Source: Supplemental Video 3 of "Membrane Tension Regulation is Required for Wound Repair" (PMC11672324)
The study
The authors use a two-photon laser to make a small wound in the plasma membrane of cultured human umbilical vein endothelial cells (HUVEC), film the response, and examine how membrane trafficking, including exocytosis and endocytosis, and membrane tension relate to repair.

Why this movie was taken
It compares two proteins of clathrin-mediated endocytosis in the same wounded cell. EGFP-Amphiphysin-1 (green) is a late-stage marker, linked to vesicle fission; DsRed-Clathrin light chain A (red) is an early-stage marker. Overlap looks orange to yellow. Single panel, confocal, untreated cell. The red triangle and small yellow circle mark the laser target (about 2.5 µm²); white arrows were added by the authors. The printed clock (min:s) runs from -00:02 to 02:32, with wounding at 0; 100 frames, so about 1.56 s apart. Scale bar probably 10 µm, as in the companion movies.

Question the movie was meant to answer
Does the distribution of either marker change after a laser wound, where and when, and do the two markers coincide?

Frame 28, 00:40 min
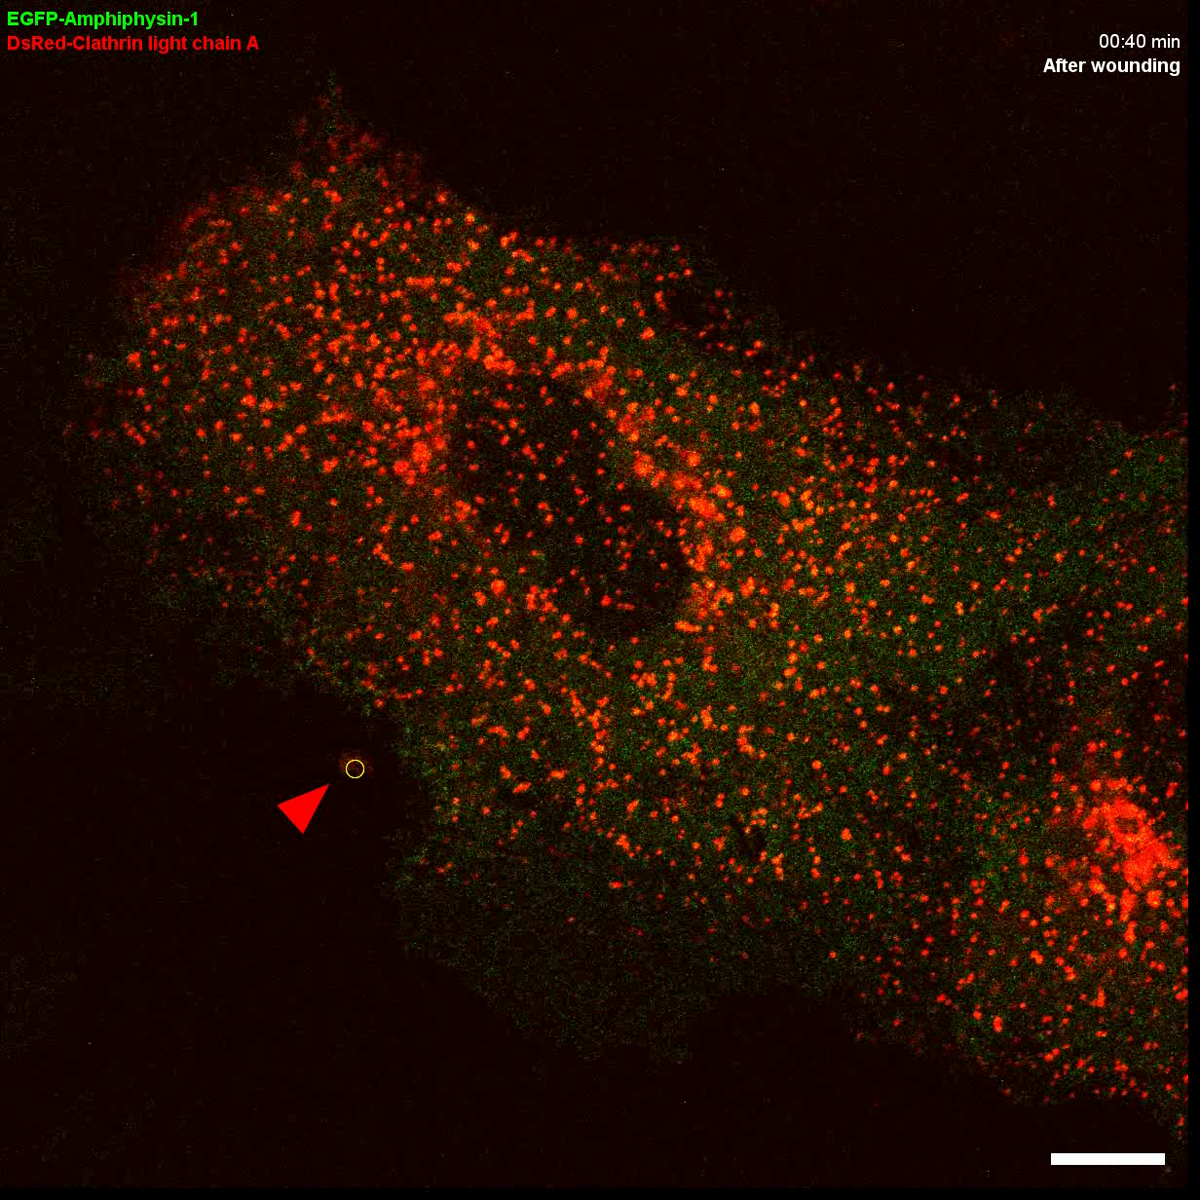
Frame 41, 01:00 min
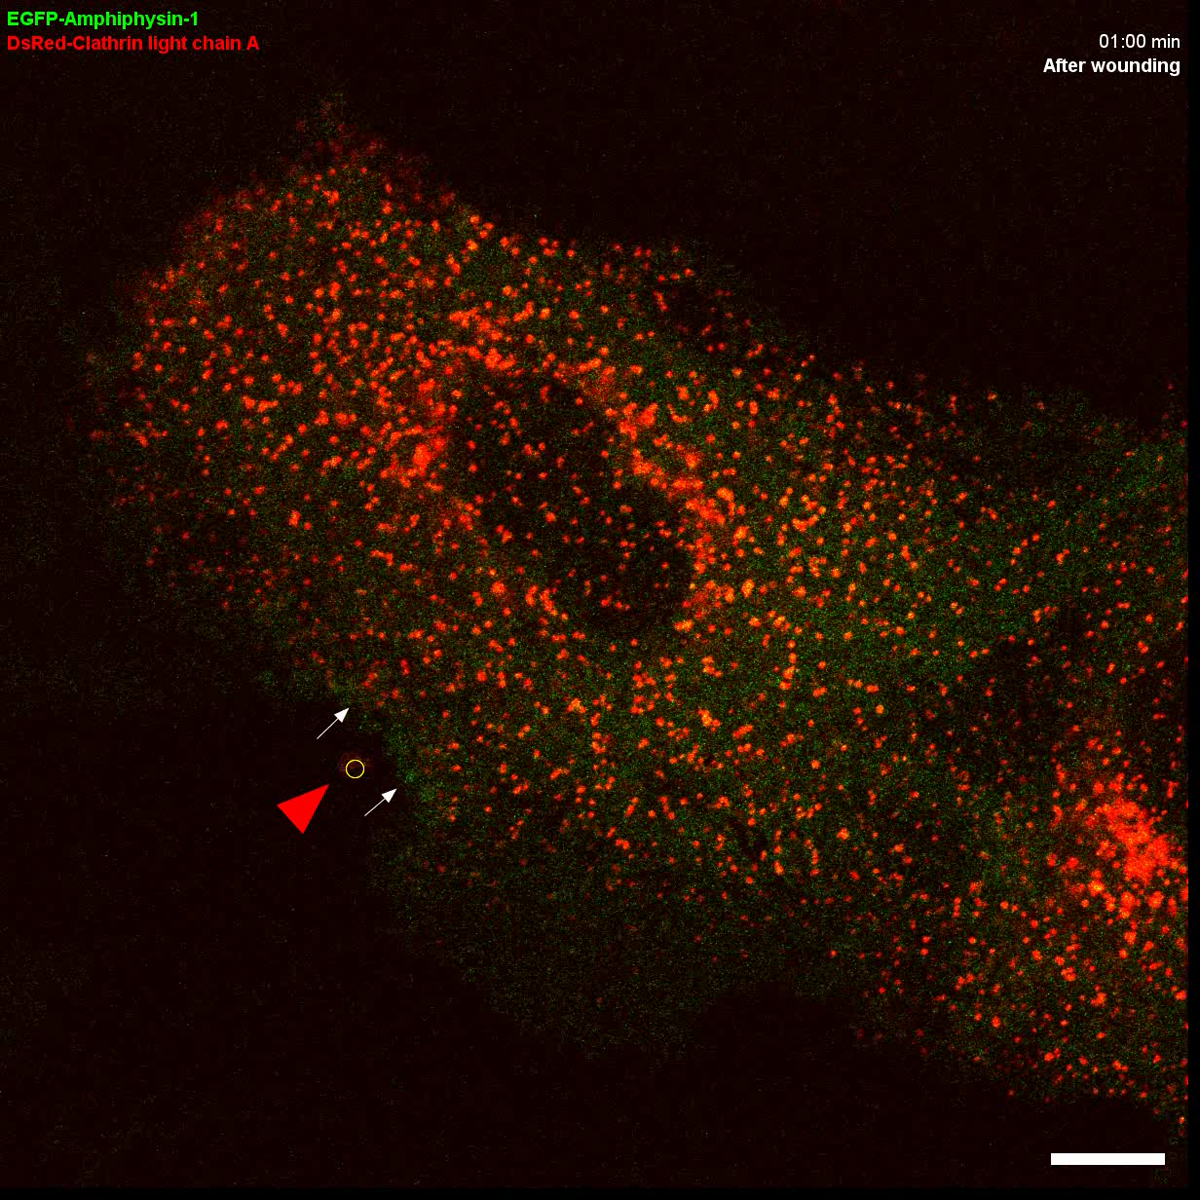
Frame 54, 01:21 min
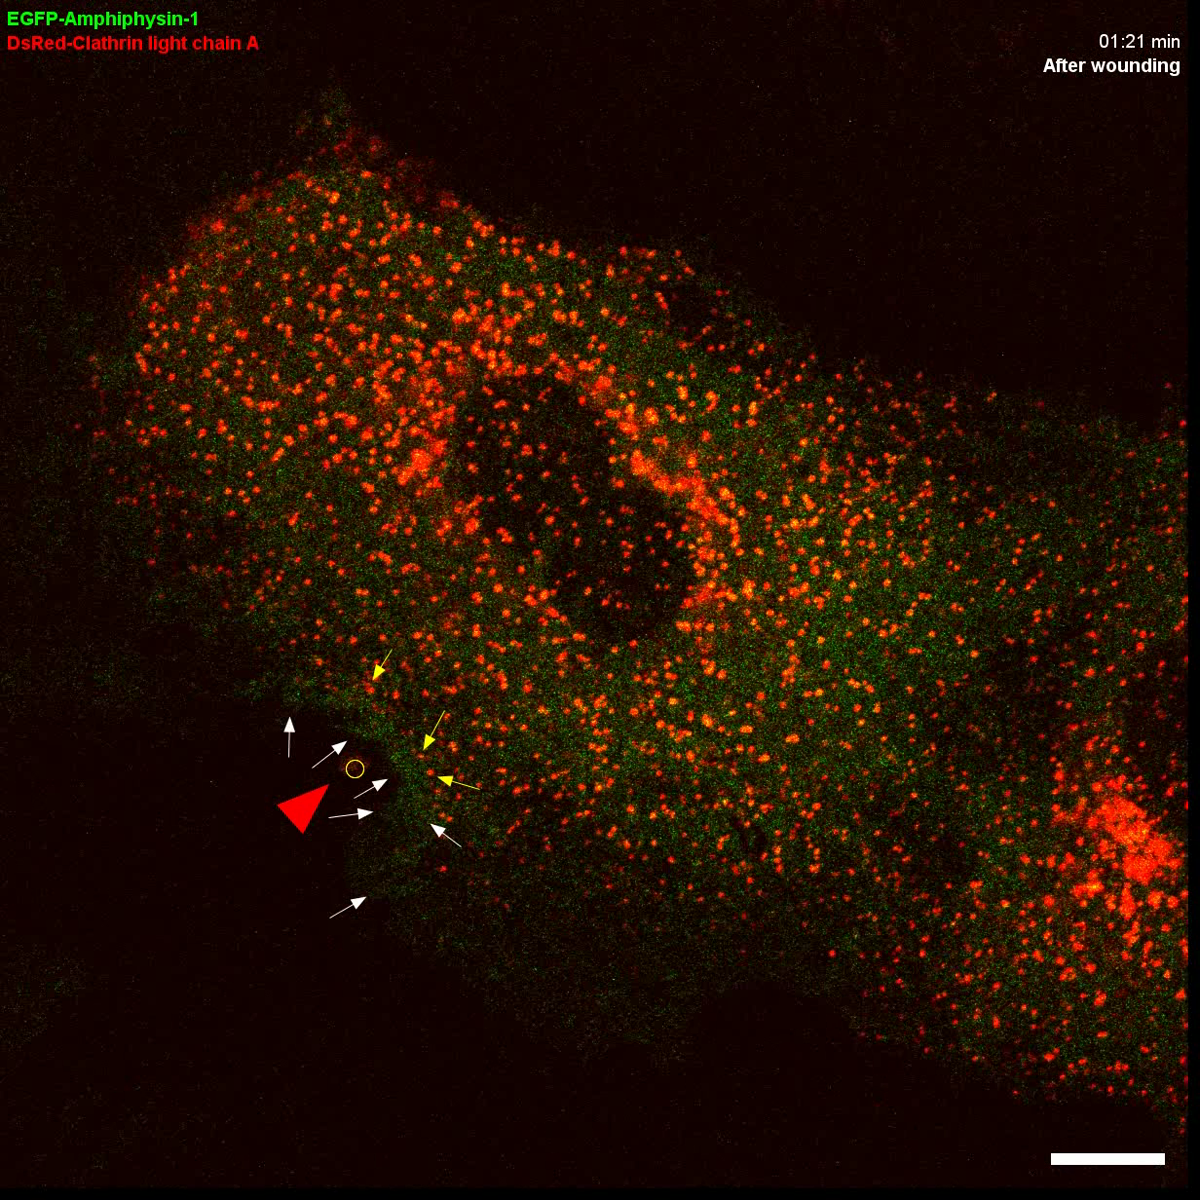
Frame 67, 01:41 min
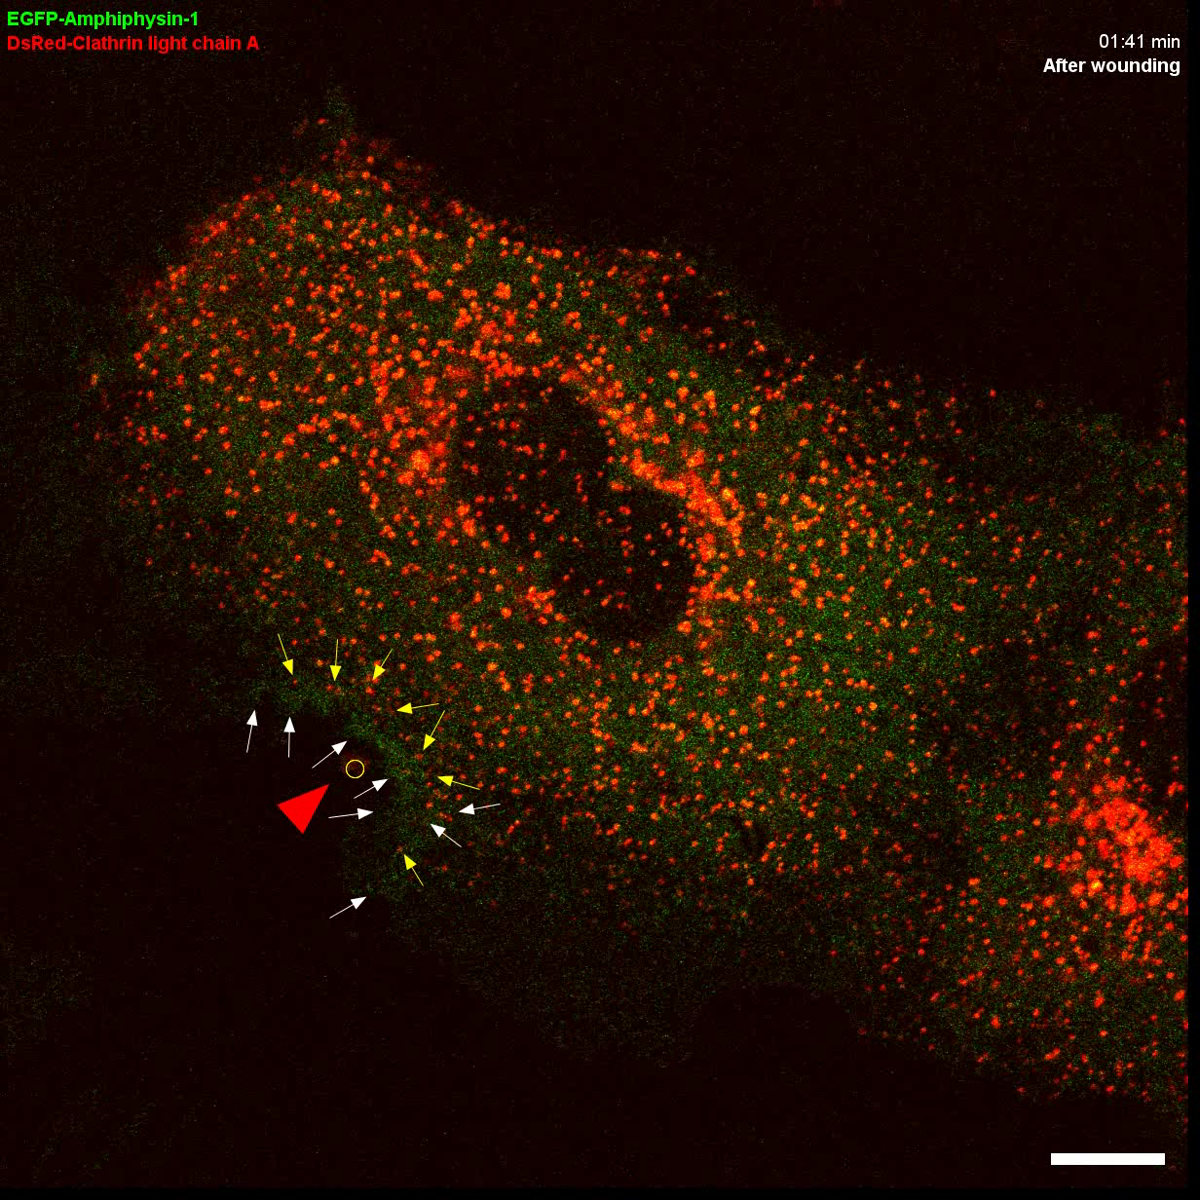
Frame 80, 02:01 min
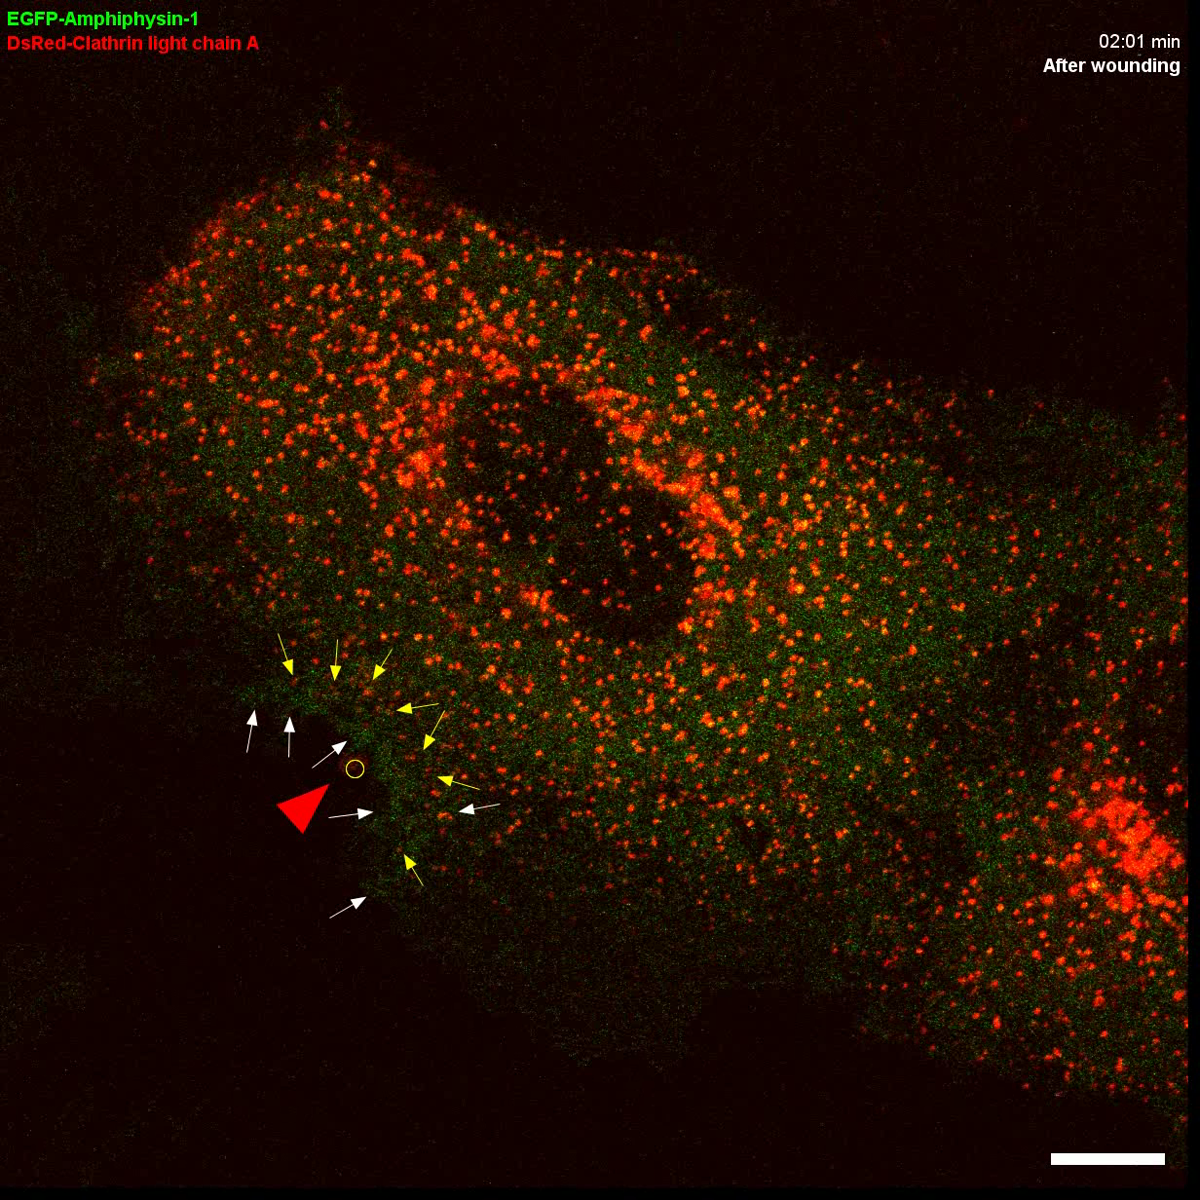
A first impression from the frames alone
Marker order reversed at the wound edge: amphiphysin arrives first, and isolated clathrin spots appear later inside or behind its rim. Seen: amphiphysin forms a faint fringe by about 0:40 and a continuous rim by 1:21. New clathrin spots at or within this zone appear only later (about 1:05, 1:20, 1:32 and 1:57), and the 1:57 spot brightens inside a band that was already amphiphysin-rich. Known: at an ordinary pit clathrin comes first and amphiphysin joins late at the neck, and amphiphysin can bind clathrin and AP2. Inference: at a wound edge, amphiphysin on remodelled membrane could act as an early scaffold on which a few coats assemble. This differs from a simple early/late reading of the two markers. Alternatively, the rim and the coats are unrelated and share only a newly spread membrane.

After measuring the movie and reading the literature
Amphiphysin rim at wound; reversed clathrin order unproven
In one wounded cell the edge that spreads back carries extra amphiphysin and few clathrin spots, but new clathrin spots arise in amphiphysin-rich places at unwounded edges just as they do at the wound, so this movie gives no good evidence that amphiphysin seeds clathrin coats there.

What is missing comes first. Whether amphiphysin causes coats cannot be tested in this movie: it is one cell, with no membrane marker, no mutants and no second amphiphysin/clathrin movie. In 2 of 2 other amphiphysin movies opened, no edge rim is seen by eye.

Seen here: after the laser hit the margin pulled back, and local cell area fell by about a fifth by frame 19 and recovered by frame 55. As it spread back, amphiphysin became relatively enriched at the margin while clathrin spots in its outer zone became sparse. The edge-to-inner green ratio rose from 0.43 to 0.85, red did not follow, and unwounded margins stayed at 0.43-0.54. Much of that ratio comes from lasting dimming of the nearby interior; absolute edge green rose only about 22%, more close to the target.

The reversed order is mixed. Green rose before diffuse red in 5 of 8 rings, with 1 tie and 2 reversed. Of four clathrin spot sites traced, two brightened after the amphiphysin rim had formed, as the reader said, and two already had faint red at frame 29. The '1:57' site was bright half a minute earlier. The field dims and partly recovers in these minutes, neighbour cell included, and births also rise at unwounded margins, though more steeply at the wound.

The reader's main test came out without wound specificity. In 19 of 26 wound births, amphiphysin beforehand exceeded the median of matched points (mean rank 0.67), but unwounded margins gave 0.69 (n=84), and green at the wound was flat through onset. Matching on faint red already present took the control rank to 0.53, but the wound rank only to 0.61 (n=25, p=0.10). That residue points the reader's way, so a small wound effect is not excluded. In Video 4 dynamin may also rise slightly before AP2 in the edge fold.

I therefore favour, at about 70%, a re-spreading margin that holds amphiphysin but few detectable coats, with ordinary coats appearing behind it. The nature of the rim (membrane-bound, fold, or unresolved pits) is untested.

The source paper's Fig. S2F shows this same cell, with rim and spots arrowed and called concomitant; it says clathrin's baseline prevented counting and does not time the two. The nearest other paper opened, PMC3062526, places amphiphysin1 near scission after slow clathrin build-up, without wounds. What is new is only a measurement in one cell, of modest interest.

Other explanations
1) Amphiphysin seeds coats at the wound edge (reader): about 12%. For: 19 of 26 births in green-richer places, residual 0.61 after red matching, 2 of 4 traced spots. Against: same rank at unwounded margins; flat green at onset; 7 of 26 births at rank below 0.5. 
2) Clathrin-independent amphiphysin on low-tension or PIP2-rich membrane, explaining the rim: about 40%, compatible with the best explanation. For: green-only rise, wounded side only. Against: no membrane marker, small absolute gain over the whole wound margin, no rim in 2 of 2 other amphiphysin movies. 
3) Fold or ruffle volume: about 30% for part of the rim. For: Video 4 edge fold has both AP2 and dynamin. Against: diffuse red does not rise in proportion here. In Video 4 the late marker dynamin seems to reach half-rise about one 7-frame sample before AP2 in two of three rings near the target (my reading of a check numbers), which mildly favours the reader's order and not a pure volume effect. 
4) Focus recovery makes spots look newly arrived: contributes; cannot make a wounded-side, green-only rim. 
5) Unresolved amphiphysin-positive pits with DsRed below the display floor (the authors' CME reading): about 20%. 
Figures overlap because 2, 3 and 5 concern the rim and 1 and 4 the spots.

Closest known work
Nearest: PMC11672324 (source, opened): same cell, same rim and spots, read as concomitant CME; the order is not timed. PMC3062526 (opened at amphiphysin passages): clathrin light chain builds up slowly to scission, amphiphysin1 is in the N-BAR group recruited near scission and then lost; scission-aligned TIRF, no wounds; N-BAR module detected at about half of events or fewer. PMC3323523 (opened at passages): BIN1 and endophilin2 peak 2-4 s before scission; no wounds. Abstracts only: PMC4455092 and PMC8505629 (tension and BAR assembly), PMC4505496 (curvature and epsin-driven clathrin assembly). Nothing on amphiphysin before clathrin at wounds in 9 searches. Left as new: only the measurement, in one cell, that the rim rises in green without matching diffuse red or clathrin spots, and that births show no wound-specific link to amphiphysin before red matching.

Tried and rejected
Raw births without arrow masks: false onsets, redone. Edge-depth matching alone: positive at the wound, but equally so at unwounded margins. Ring half-rise: earlier green in 5 of 8 rings, 1 tie, 2 reversed; laser-spot autofluorescence and arrows intrude, so not proof either way. My first wording that edge green 'doubled' was too strong: the ratio doubles, absolute edge green rises about 22%. My first wording that faint red 'largely' explains the wound effect was also too strong (0.67 to 0.61). Red sits on a display floor near 18, so weak DsRed may be clipped. Hand-set thresholds, few non-independent births, no multiple-test correction. The reader's refuting condition (coats before amphiphysin) was not strictly met: faint red precedes detected onset, but was not shown to precede amphiphysin.

